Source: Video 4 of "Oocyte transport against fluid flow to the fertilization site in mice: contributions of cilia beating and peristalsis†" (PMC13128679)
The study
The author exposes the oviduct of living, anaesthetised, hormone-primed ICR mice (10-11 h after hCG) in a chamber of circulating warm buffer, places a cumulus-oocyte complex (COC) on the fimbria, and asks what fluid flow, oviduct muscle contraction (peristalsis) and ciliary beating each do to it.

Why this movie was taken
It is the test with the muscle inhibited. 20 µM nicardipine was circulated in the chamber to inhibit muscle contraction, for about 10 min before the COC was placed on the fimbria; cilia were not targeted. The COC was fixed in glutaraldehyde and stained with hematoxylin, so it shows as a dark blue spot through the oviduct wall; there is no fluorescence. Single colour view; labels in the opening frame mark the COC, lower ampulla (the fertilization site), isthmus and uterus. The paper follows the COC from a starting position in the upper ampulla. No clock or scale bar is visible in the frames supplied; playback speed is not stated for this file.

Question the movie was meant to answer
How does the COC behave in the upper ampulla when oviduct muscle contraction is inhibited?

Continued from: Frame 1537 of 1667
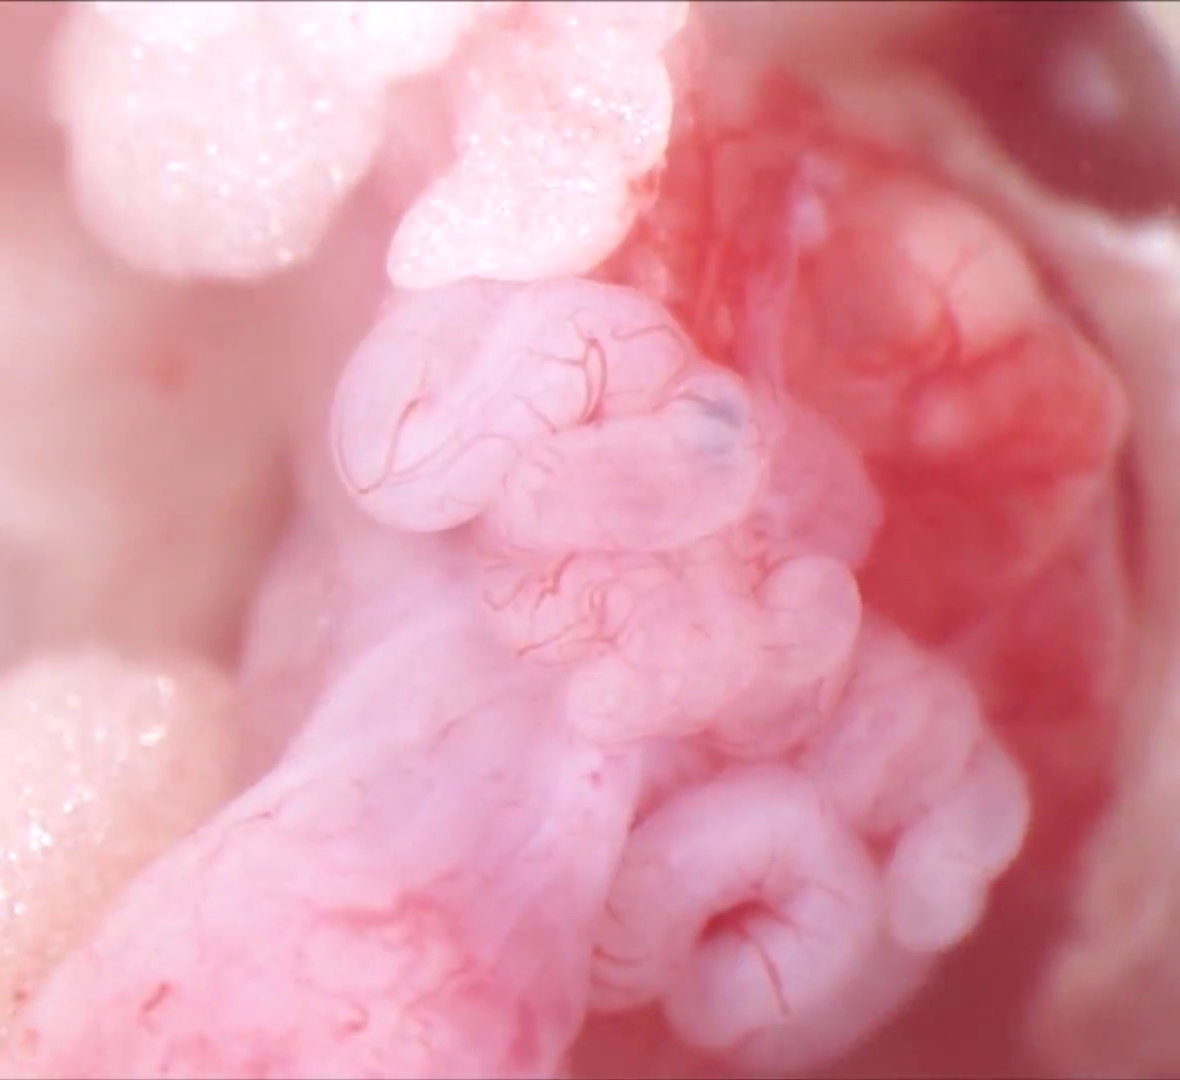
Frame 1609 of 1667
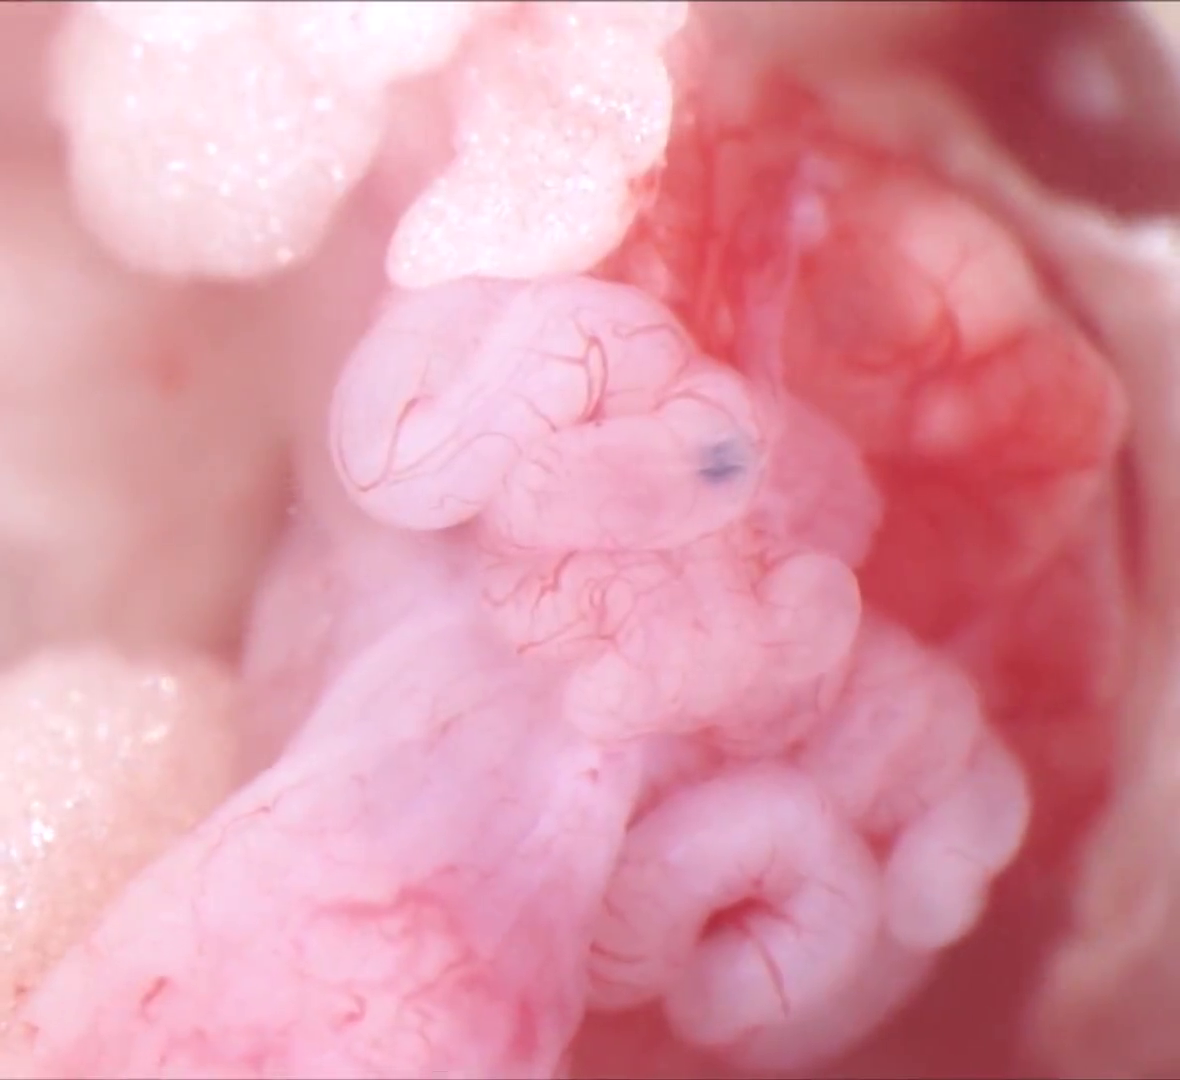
The COC has now come round the turn and entered the end of the adjoining ampullary limb, still with no contraction of the wall behind it. Measured against the nearby wall vessels and the groove between the two limbs, its stained centre has moved by most of its visible diameter. The dark patch on the earlier side of the turn has gone, and the formerly pale leading part is now compact and dark. This supports real travel past the bend rather than rolling in place, with the COC probably rising closer to the wall or clear of folds as it emerges.

Two breathing lurches cross this interval. The largest step comes across the first, a smaller one across the second, and together they account for more than half of the passage. The COC also moves on between and after them while the tract is quiet. Breathing probably helped it clear the turn, with a continuous drive, by ciliary traction or cilia-driven currents at the wall, acting throughout.

Fine streaks still cross the COC, probably overlying mucosal folds. The ampulla and isthmus keep their calibre, so the nicardipine block appears to hold.

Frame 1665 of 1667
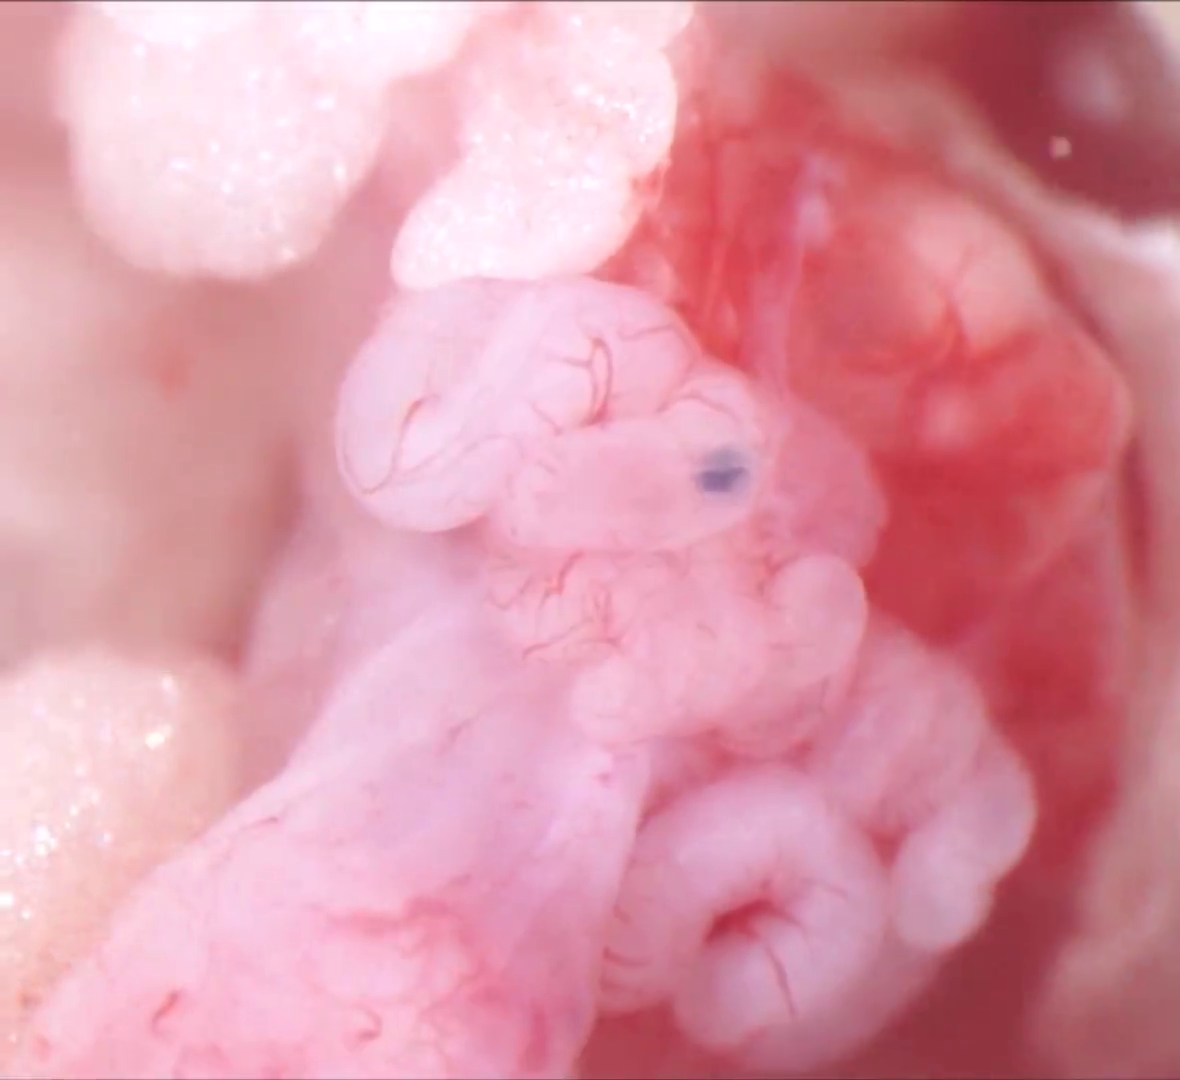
The COC continues slowly into the adjoining ampullary limb as the movie ends, still with no contraction of the wall behind it. Allowing for the loop's small shift, it has moved about a quarter of its diameter away from the turn. Two breathing lurches cross this interval, and nearly all of the gain appears across them, with little or no advance in between. The COC also looks darker and more compact with the wall in focus, so it has probably risen closer to the wall or cleared the overlying folds.

Across the whole movie, the COC has rounded two bends without a visible peristaltic wave or any sustained slip back, and the ampulla and isthmus have kept their calibre. Visible muscle contraction is therefore not needed to move it through this part of the ampulla. Cilia are the likeliest drive, probably helped by breathing where the COC is held up, but the movie cannot separate traction from cilia-driven currents close to the wall, and does not show whether peristalsis would have changed the pace. The limb the COC has entered is the one the lower-ampulla bracket opened onto in the first frame, so it appears to have just reached the start of that region.

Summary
The ovulated COC must travel through the coiled ampulla, where cilia, fluid and muscle contraction could all act on it. Here nicardipine blocks calcium entry into the muscle, leaving the untargeted cilia to carry a fixed, passive COC. Bulk fluid in the mouse oviduct runs toward the ovary and persisted under nicardipine in other work [PMC7902839], so it more likely opposes the COC.

The opening image is held still until about frame 125. The COC then creeps round the outer bend of an upper ampullary loop, slowest at about 400-465 (0.2 diameters per 100 frames) and quickening from about 565. It runs through the next stretch at nearly 2 diameters per 100 frames (873-1149), slows again to 0.3-0.4 (1300-1433), then speeds up through the second turn while folds partly hide it (1473-1537). It emerges into the adjoining limb by 1609 and is still edging forward at 1665. In all it covers about 13 of its own diameters.

Regular lurches, probably breathing, shift the whole tract about every 34 frames. No travelling constriction is visible, and between lurches the wall changes shape far less than in the companion movies without an early nicardipine block.

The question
With muscle contraction inhibited, the COC keeps moving forward through the upper ampulla, at an uneven pace and without sustained reversal. Compare frames 130, 701, 873, 1149, 1433 and 1665. By the end it has entered the limb that the lower-ampulla bracket opens onto, so it appears to have just reached that region.

Why it moves is only partly answered here. Peristalsis is not needed, and cilia are the likeliest drive, but their beating is not resolved. The companion movies help. With the cilia stopped by orthovanadate, the COC showed no net advance although the tract still moved. In the movie taken 1 h after peristalsis inhibition, the COC went back and forth by more than its own diameter. In the ink movie, ink and COC travelled in opposite directions. Each is a single example in another oviduct, so they do not show how muscle changes the speed.

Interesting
1. The COC slows on its approach to each bend and speeds up as it rounds it. Curvature or crowded folds may raise resistance, or ciliary drive may vary locally. The pace difference is fairly certain; its cause is not. Tracking several COCs and beads, then mapping cilia and folds in the same oviducts, would test this.

2. The COC changes outline, and slanting streaks cross it at 1049 and 1489-1609. Lengthwise mucosal folds probably veil or guide it, though rolling is possible. Confidence is moderate for folds and low for rolling. Optical coherence tomography with an asymmetrically marked COC could separate these.

3. Breathing seems to help. About 60% of the advance falls in the half of each cycle around the lurch, and over 80% in the slowest stretch (370-535), where the COC hardly moves between breaths. In the fast stretch it also moves quickly while the tract is still. The COC does not slip back, so breaths may loosen it from folds while cilia give the direction. Confidence is high for the timing and low for the mechanism. A brief pause in ventilation, with and without ciliary beating, would test this.

